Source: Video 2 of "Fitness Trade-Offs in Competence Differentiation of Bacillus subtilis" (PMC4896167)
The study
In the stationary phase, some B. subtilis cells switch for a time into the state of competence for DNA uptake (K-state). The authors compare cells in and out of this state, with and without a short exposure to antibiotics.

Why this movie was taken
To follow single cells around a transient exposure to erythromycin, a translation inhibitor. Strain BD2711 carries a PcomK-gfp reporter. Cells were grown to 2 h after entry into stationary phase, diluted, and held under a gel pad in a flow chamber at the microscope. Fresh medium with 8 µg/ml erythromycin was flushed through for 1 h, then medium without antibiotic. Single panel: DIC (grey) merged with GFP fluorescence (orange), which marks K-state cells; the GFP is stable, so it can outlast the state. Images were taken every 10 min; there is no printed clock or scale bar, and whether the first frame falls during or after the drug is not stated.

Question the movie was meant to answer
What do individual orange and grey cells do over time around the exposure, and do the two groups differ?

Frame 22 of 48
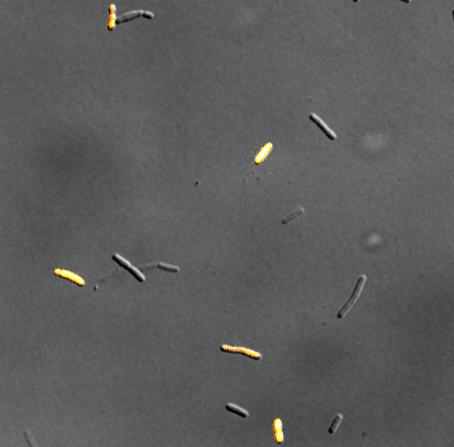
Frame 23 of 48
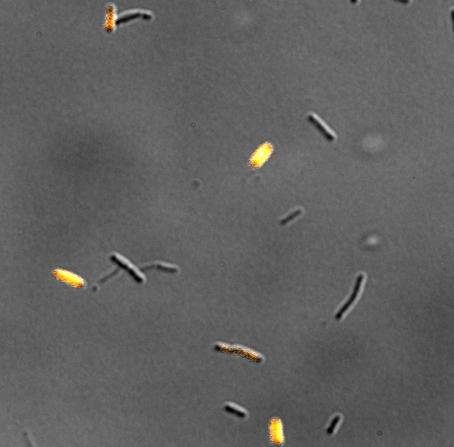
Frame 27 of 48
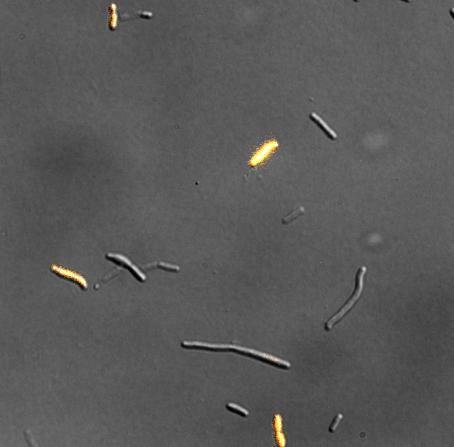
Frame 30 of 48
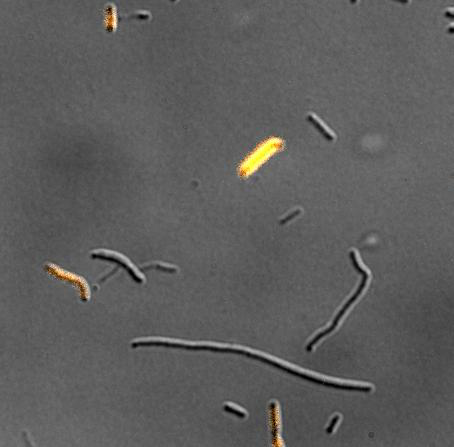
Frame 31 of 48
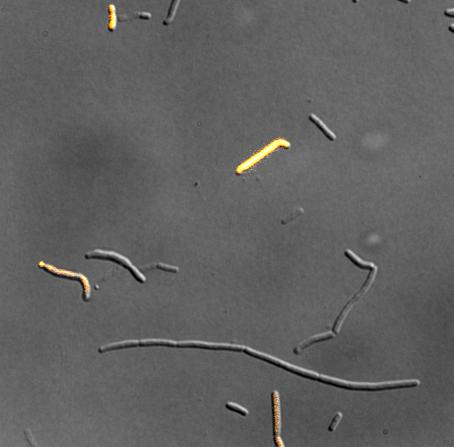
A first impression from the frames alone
GFP confined to one half of an apparently undivided filament suggests a septum long before DIC shows one. Seen: in frames 25-27 the last PcomK-gfp signal sits mainly in the right half of this filament, and the other half is already unmarked. DIC shows no gap until frame 31. Established: free cytoplasmic GFP spreads along a continuous cell in seconds, so a gradient cannot last 20-30 min without a barrier. Inference: a closed septum probably split the filament by about frame 25, when a mid-length kink is also visible. The later 'burst' of division may then be mostly a burst of septa becoming thick enough to see. The two halves must also differ, either in growth (more dilution in one) or in residual GFP synthesis, so sister fates diverged at the first division after release. This weakens the reading that division stayed blocked while elongation ran. The background does not predict it.

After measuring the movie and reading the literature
Half-coloured bacterial filament is exaggerated by the video
One growing bacterium seemed to keep its green-protein signal in only one half, hinting at a hidden dividing wall, but the display cut-off and video compression can turn a small, gradual difference into that picture, and this movie cannot show whether a wall was there.

The decisive tests, raw GFP, a membrane dye or FRAP, cannot be run on this file, so whether a wall closed early in this one filament stays open.

The first K-state cell to restart does look half-coloured as its PcomK-gfp fades. The overlay is higher right of the kink in 8 of 8 frames from 22 to 29, after being equal in 20 and 21. But the left is still coloured in frames 25 and 26, and by frame 27 the colour is a patch near the right end.

The sharp appearance cannot be trusted. Colour edges fall on the video's 16-pixel blocks, one of which lies on the kink. This alone proves little: a filament with a true compartment shows the same locking. The display is also non-linear, with overlay falling far faster than dilution. In simulation, a smooth 1.3-fold slope with no wall became half-coloured in 26-36 of 60 runs. Uniform GFP never did, 0 of 180, so some real difference in apparent signal is needed. A step at the kink did so more often than the slope, 49-60 of 60, which counts for the reader. The end patch at frame 27 was uncommon with smooth slopes and more frequent with a step nearer the right end; settings were assumed, so this does not decide.

Brightness speckle, less affected by colour blocking, shows a weak right excess from frame 25 but not in 24. Its jump at the kink ranks at the 4th, 81st, 94th, 40th and 34th percentile in frames 24-28: no consistent step. The right half also looks wider and has more DIC contrast, even without colour, so thickness, focus or tilt may explain the difference; that is inference. The two sides of the kink lengthen alike, which argues against unequal dilution.

Figure 5A shows this same cell with a slight right bias, unremarked. In the upper filament, where a compartment surely forms, a faint DIC notch precedes the clear GFP difference, so DIC lag is not general even here.

The nearest opened paper, PMC4474612, describes ComGA- and Maf-dependent division arrest at K-state exit. This filament does not strengthen or weaken that view. I put the exaggerated-display account at about 60% and an early septum somewhere at about 30%; the latter would be an ordinary event in a new setting.

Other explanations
1. Closed septum at the kink by about frame 25 with unequal GFP, about 20%. For: right bias in 8 of 8 frames, half-coloured result most frequent in step simulations, jump at the kink at the 94th percentile in frame 26, gap there in frame 31. Against: jump at the 4th, 40th and 34th percentile in frames 24, 27, 28; a simple kink step gave the end patch in 0 of 360 runs, though kink step plus slope with a high cut-off gave it in 18 of 34 and 24 of 38 visible runs; both sides lengthen alike, 15 to 91 and 14 to 94 px, so unequal dilution is not the source; the kink fits already at frame 20 with equal GFP.
2. Septum nearer the right end (site of the later gap, fraction 0.69), about 15%. For: end patch in 15-17 of 40 runs at some settings for frame 27, more than smooth slopes. Against: frame 28 colour spans the site, and no DIC gap until 31.
3. Uneven residual GFP synthesis without a wall, about 5%: diffusion should even it out; untestable here.
4. Focus change as sole cause: not supported, since in-focus frames 24 and 26 keep a 1.5- and 1.8-fold overlay bias. Blurred frame 25 does show the largest ratio of frames 22-26 (3.0).
Positive control, 1 filament: the upper one forms a true GFP-retaining compartment, a sharp peak followed in frames 36-38, with a faint DIC notch at frame 34 before the GFP difference is clear. There, DIC did not lag GFP.

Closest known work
PMC4474612 (opened in passages) is the nearest opened paper: cells leaving competence stay blocked in elongation and division for over 90 min, through ComGA and Maf, and comGA mutants filament because Maf still stops division. Same: elongation and division controlled separately at K-state exit. Different: no erythromycin, no GFP split within a filament, no septum-versus-DIC timing. What would be left as new, a septum hidden from DIC after erythromycin, is not shown here. PMC3781949 (Maf) could not be opened. Abstract openings only: PMC13599486, division completion is technically hard to time, membrane reporter; PMC12403567, comK overexpression blocks division and elongates cells.

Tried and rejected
First segmentation failed. Grid-locked colour as proof of artefact: rejected after the control, since a true compartment shows it too. Compression of uniform GFP as full cause: rejected, 0 of 180. Unequal lengthening: not found to frame 29; the frame-30 kink fit is unreliable. DIC width and contrast as proof of thickness: suggestive only. Video3 as independent support: rejected, colour fills one block. The upper filament's small bright compartment is real but is a different feature.

